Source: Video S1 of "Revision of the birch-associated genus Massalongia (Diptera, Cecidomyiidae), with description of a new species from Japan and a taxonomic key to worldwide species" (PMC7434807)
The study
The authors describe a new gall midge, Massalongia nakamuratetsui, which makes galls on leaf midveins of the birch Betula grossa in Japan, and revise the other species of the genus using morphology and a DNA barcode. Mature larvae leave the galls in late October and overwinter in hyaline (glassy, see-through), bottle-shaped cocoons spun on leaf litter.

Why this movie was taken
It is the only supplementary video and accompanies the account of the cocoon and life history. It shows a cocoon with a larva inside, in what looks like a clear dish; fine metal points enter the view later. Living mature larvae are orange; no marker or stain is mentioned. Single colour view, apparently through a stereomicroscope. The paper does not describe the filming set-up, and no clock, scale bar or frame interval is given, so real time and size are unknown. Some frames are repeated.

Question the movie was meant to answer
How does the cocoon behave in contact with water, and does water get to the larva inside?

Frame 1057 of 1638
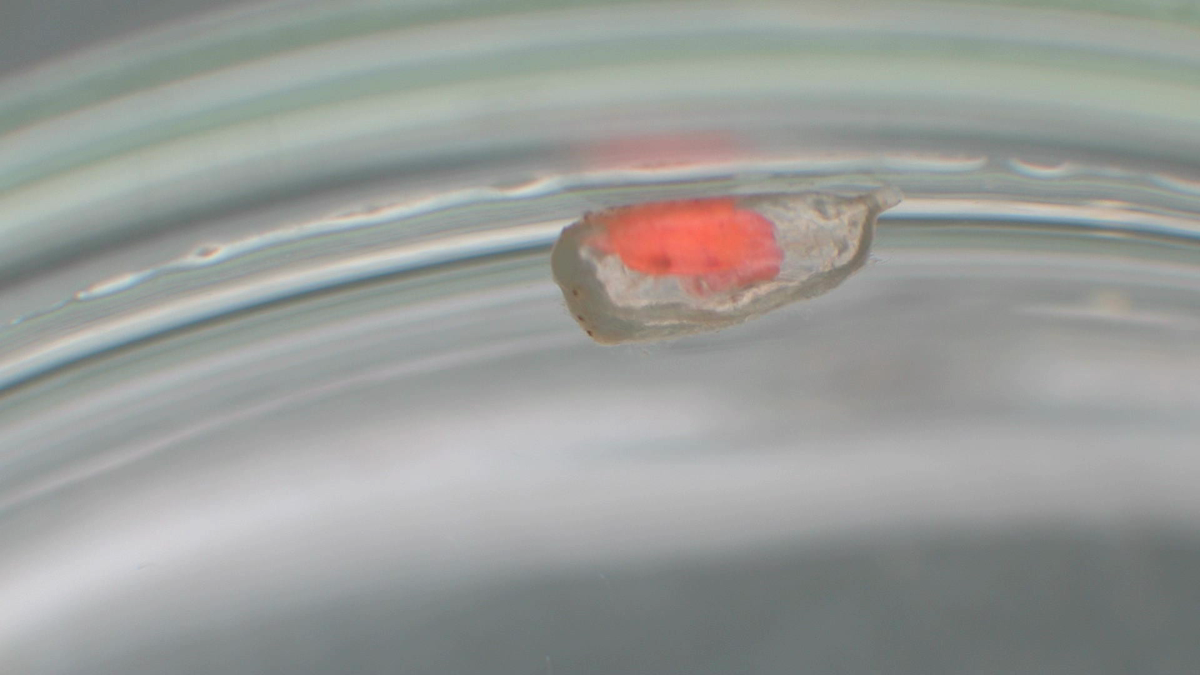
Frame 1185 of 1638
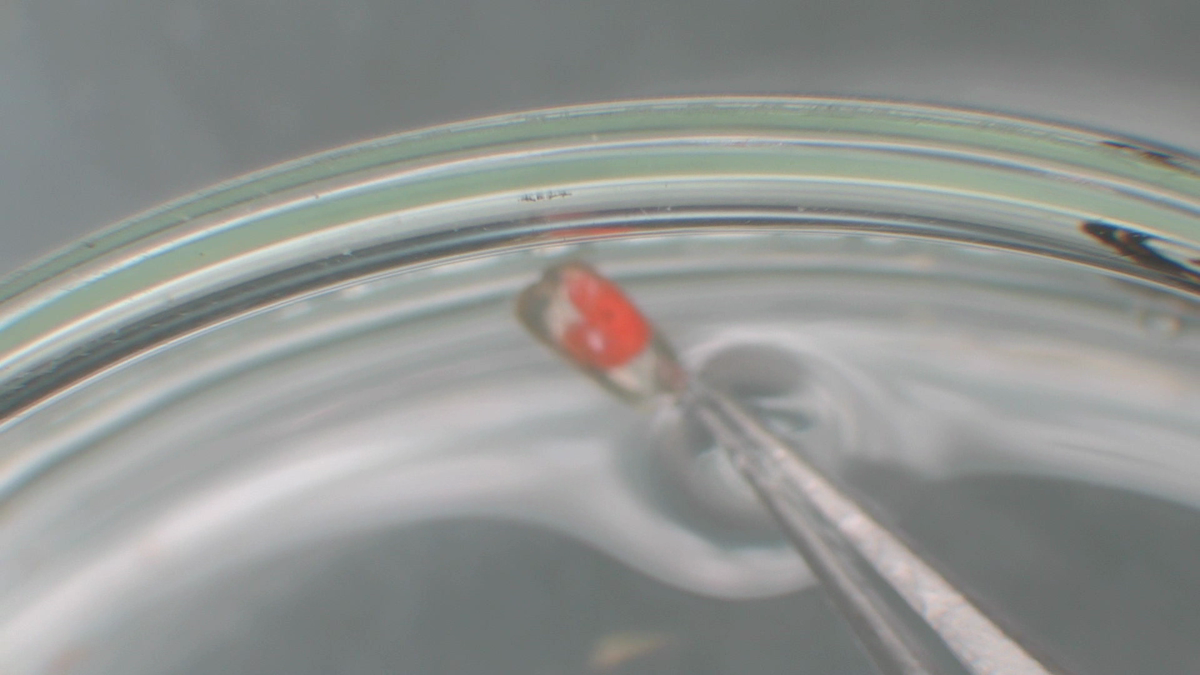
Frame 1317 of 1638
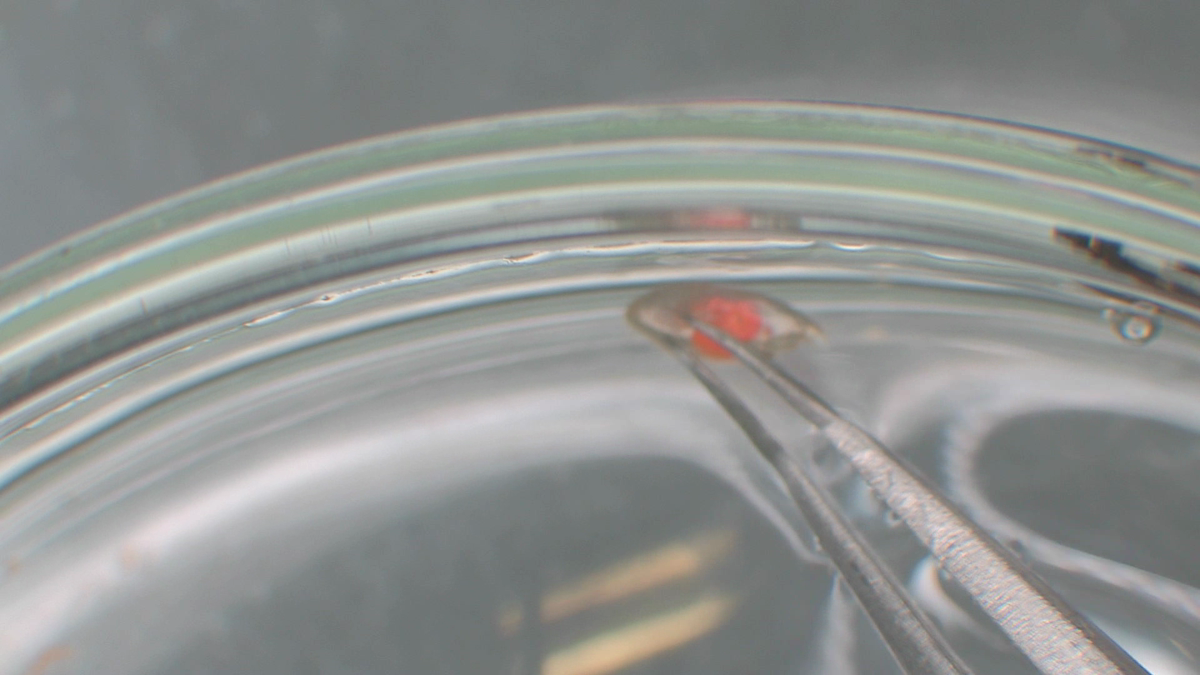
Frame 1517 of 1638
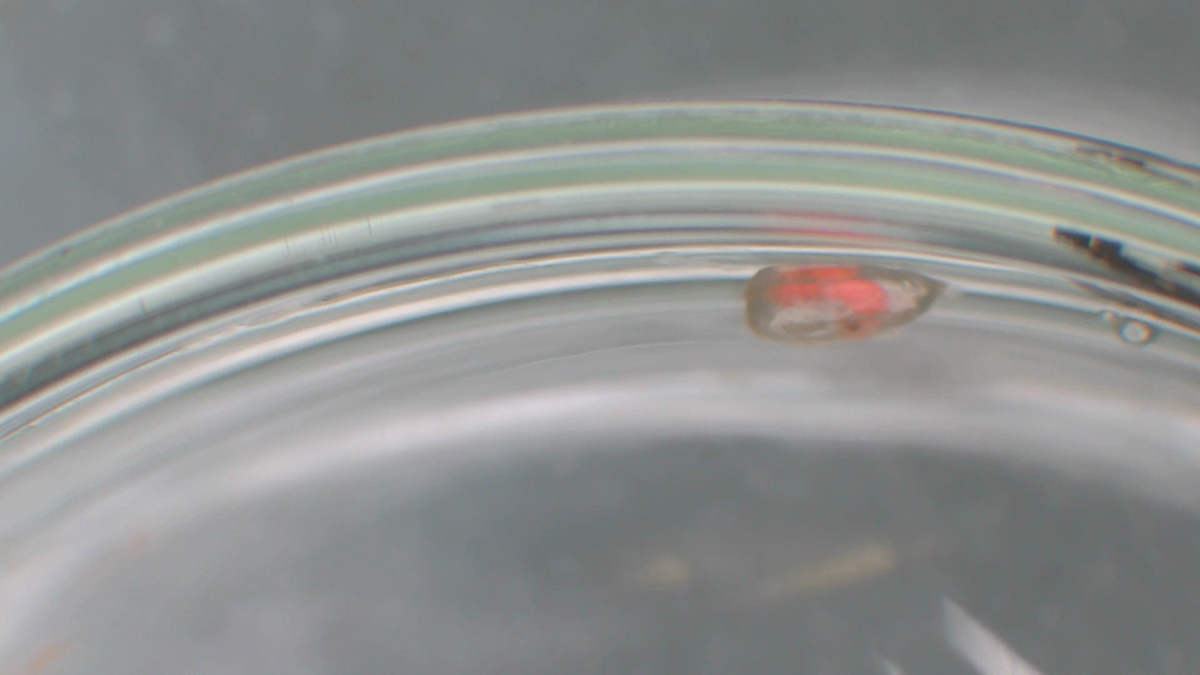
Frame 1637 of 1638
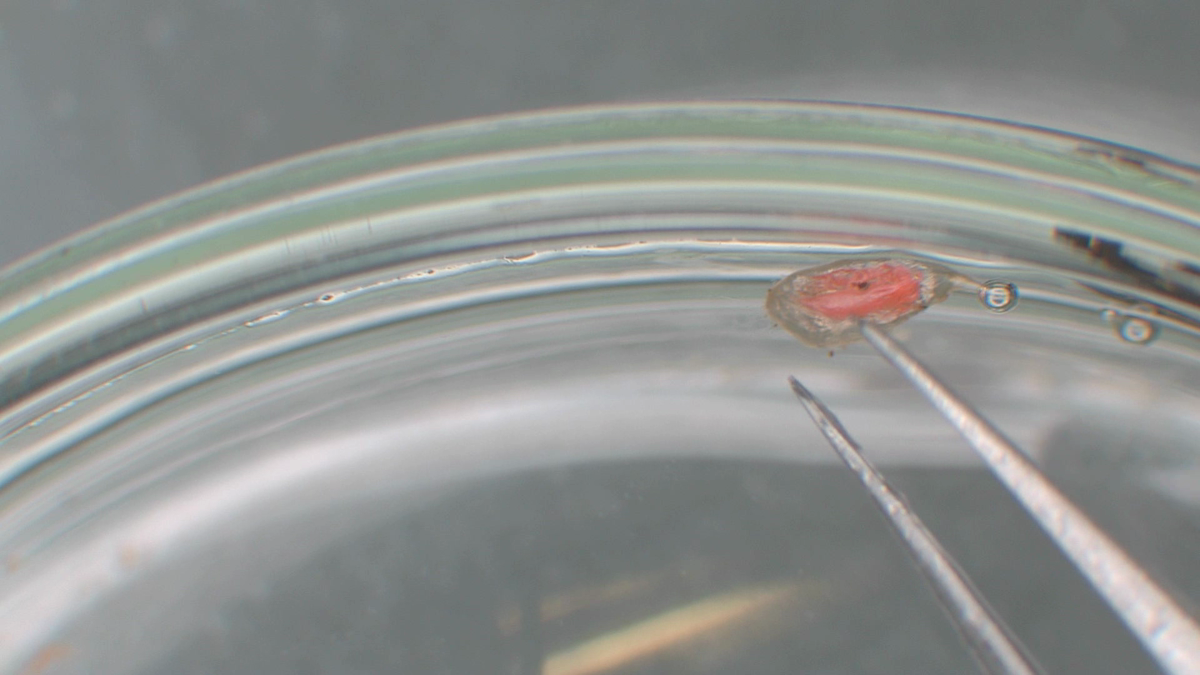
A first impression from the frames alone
Pressing the flank is followed by a persistent bubble at the neck tip, so the neck may be a vent. Frames: the neck has no bubble at frame 1543. The notes place its appearance between frames 1555 and 1558, as the forceps press the silk between larva and neck. It is still at the neck tip at frames 1590 and 1637. The bubble already on the dish wall remains separate, so it was not captured. Inference: pressure drove trapped gas through a narrow passage in the neck. The bubble staying put and its ring narrowing on release (notes) suggest a capillary passage that holds a gas-water interface and may partly draw gas back. A vent narrow enough to pin water could allow gas exchange while resisting flooding. Caveats: it happens once, late, after much handling, so the opening could be damage. Forceps can carry drops or bubbles (frame 374), and a clear liquid drop could look similar.

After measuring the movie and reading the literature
Squeezed midge cocoon shows bubble at its neck
In one of nine forceps grips on a single gall-midge cocoon in water, a round bubble-like sphere appeared at the tip of the clear neck, shrank as the grip was released and then stayed; the neck may be a hollow tube joined to the air inside, but handling damage and other sources are not excluded.

Two things come first. The sphere was seen in 1 of 9 forceps grips in which the neck tip could be watched, in one cocoon. And the tests that would show a hollow neck, a gas sphere or a natural vent cannot be run on this film.

A gall midge larva spends the winter in a glassy, bottle-shaped silk cocoon on leaf litter. The authors filmed one in water to show that it is waterproof. Near the end something happens at the neck that they do not mention. At frame 1555 forceps close on the flank where the larva bulges and the neck tip is bare; at 1558 a sphere sits on the tip. A symmetry score is low in all 13 frames sampled before and higher after, apart from 1564, where it failed. The sphere moves with the neck, the forceps tips are about 110 pixels away with nothing seen on them, and an older bubble on the dish wall stays where it was. The observation stands.

The sphere is largest while the grip lasts, ring radius 22-24 pixels. It falls to about 17 at release and stays near 16, while the wall bubble measured in the same way stays at 12-13.5. Fringes make the spread wide, and an inner-edge measure suggests that a small part of the change is focus.

The simplest account is that gas left through a hollow neck and recoil drew some back. A square-ended clear sleeve is visible hundreds of frames earlier, and the paper's Fig. 3 shows a pale cut-off neck. That is inference. Against it, eight grips gave nothing, one of them folding the cocoon strongly with the sleeve in clear view. The neck may have been in air, or closed until handling opened it. An air film outside the silk or a clear liquid could also make the sphere, and its colours did not decide between gas and liquid.

So what is seen is one sphere, its timing and its shrinkage. What is untested is its content, its source, whether the neck is open in nature, and any use in breathing or keeping out floods. Nothing shows water getting to the larva.

In the passages read, the paper names no opening or bubble, and asks for work on the bottle shape. Reed beetles overwinter in air-filled, water-tight cocoons, so air held in a cocoon is not new. A neck that passes gas was not found, though older gall midge works could not be read. Fresh cocoons squeezed under dyed water and a scan of the neck would settle it.

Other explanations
These overlap; the first concerns why the neck was open, the rest what the sphere is.
1. Neck opened or its seal lost by long handling (about 45% as the reason for the opening). For: late event; 8 earlier grips with no sphere. Against: the truncated sleeve is present early and in Fig. 3; the sphere is at the tip, not at the brown notch on the flank.
2. Air film outside the water-repellent silk pushed along to the neck (about 20%). For: the cocoon was repeatedly gripped and moved at the surface. Against: sphere at the tube end, shrinking at release. Not excluded.
3. Clear liquid: water already inside, larval fluid or oil (about 15%). For: a drop can look alike, and the larva was pinched; if water, it would count against the waterproof claim. Against: it appears to lie at the water surface without merging, and has no colour of its own.
4. Brought by the forceps, or the wall bubble captured (about 5%). For: forceps do carry clear drops or rings (367-373, and a small ring by the tips at 1174-1177). Against: tips about 110 px away with nothing seen on them at 1549-1555; wall bubble still in place. Two unread frames lie between 1555 and 1558.
5. Focus or splice artefact (<2%): scene and wall bubble continuous from 1552 to 1573.
Why 8 grips gave nothing cannot be told: neck in air, neck closed, or weaker pressure.

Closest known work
Nearest, opened: PMC7434807 (the source). Same cocoon and movie, waterproof claim and bottle shape. What is left as new: one bubble-like sphere at the neck tip during a pinch, and the reading that the neck may be hollow.
PMC4553447 (opened, passages; reed beetles): water-tight, air-filled cocoons in which the insect overwinters under water. Same idea of a cocoon holding air; differs in beetle and secreted wall; no neck or expelled gas in the passages read.
PMC3667359 (opened, passages; water spider): silk and hydrogel sheet that small gas bubbles cannot pass; no tube.
PMC7696063 (opened, passages; eri silkworm): cocoon with exit hole, air and moisture permeability measured; no immersion test in the passages read.
PMC12978243 (opened, passages; soybean gall midge): no neck or waterproofing found in what came back.
PMC5453153 (search opening only): plastron air films, relevant to rival 2.
Gagné 1967 and Bakhshi & Grover 1976, cited by the source, could not be read; either could describe the neck.

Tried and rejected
Against the reading: 8 of 9 grips with the neck tip in view gave no sphere. Ring radius quartiles overlap. The wall bubble's inner edge also fell by up to about 10%, so part of the apparent shrinkage is focus. The symmetry score failed at 1564. Forceps carry clear drops or rings elsewhere.
Colour test for gas versus liquid: redness 17-34 at 180-210 degrees on the side facing the larva, but also 13 on the opposite side at 1573 and 1-2 fringe effects from the lens; weak, not relied on.
Possible second event at 1438-1444: pale rounded outline without a dark rim, read as the sleeve itself; not counted.
Water entry after the event: red area fell from about 4,600-4,700 to 4,200-4,350 px, but the cocoon turned and shifted; nothing concluded.
Two scripts stopped on errors; only values printed before the error are used. Ten searches found no report of gas leaving a gall midge cocoon.

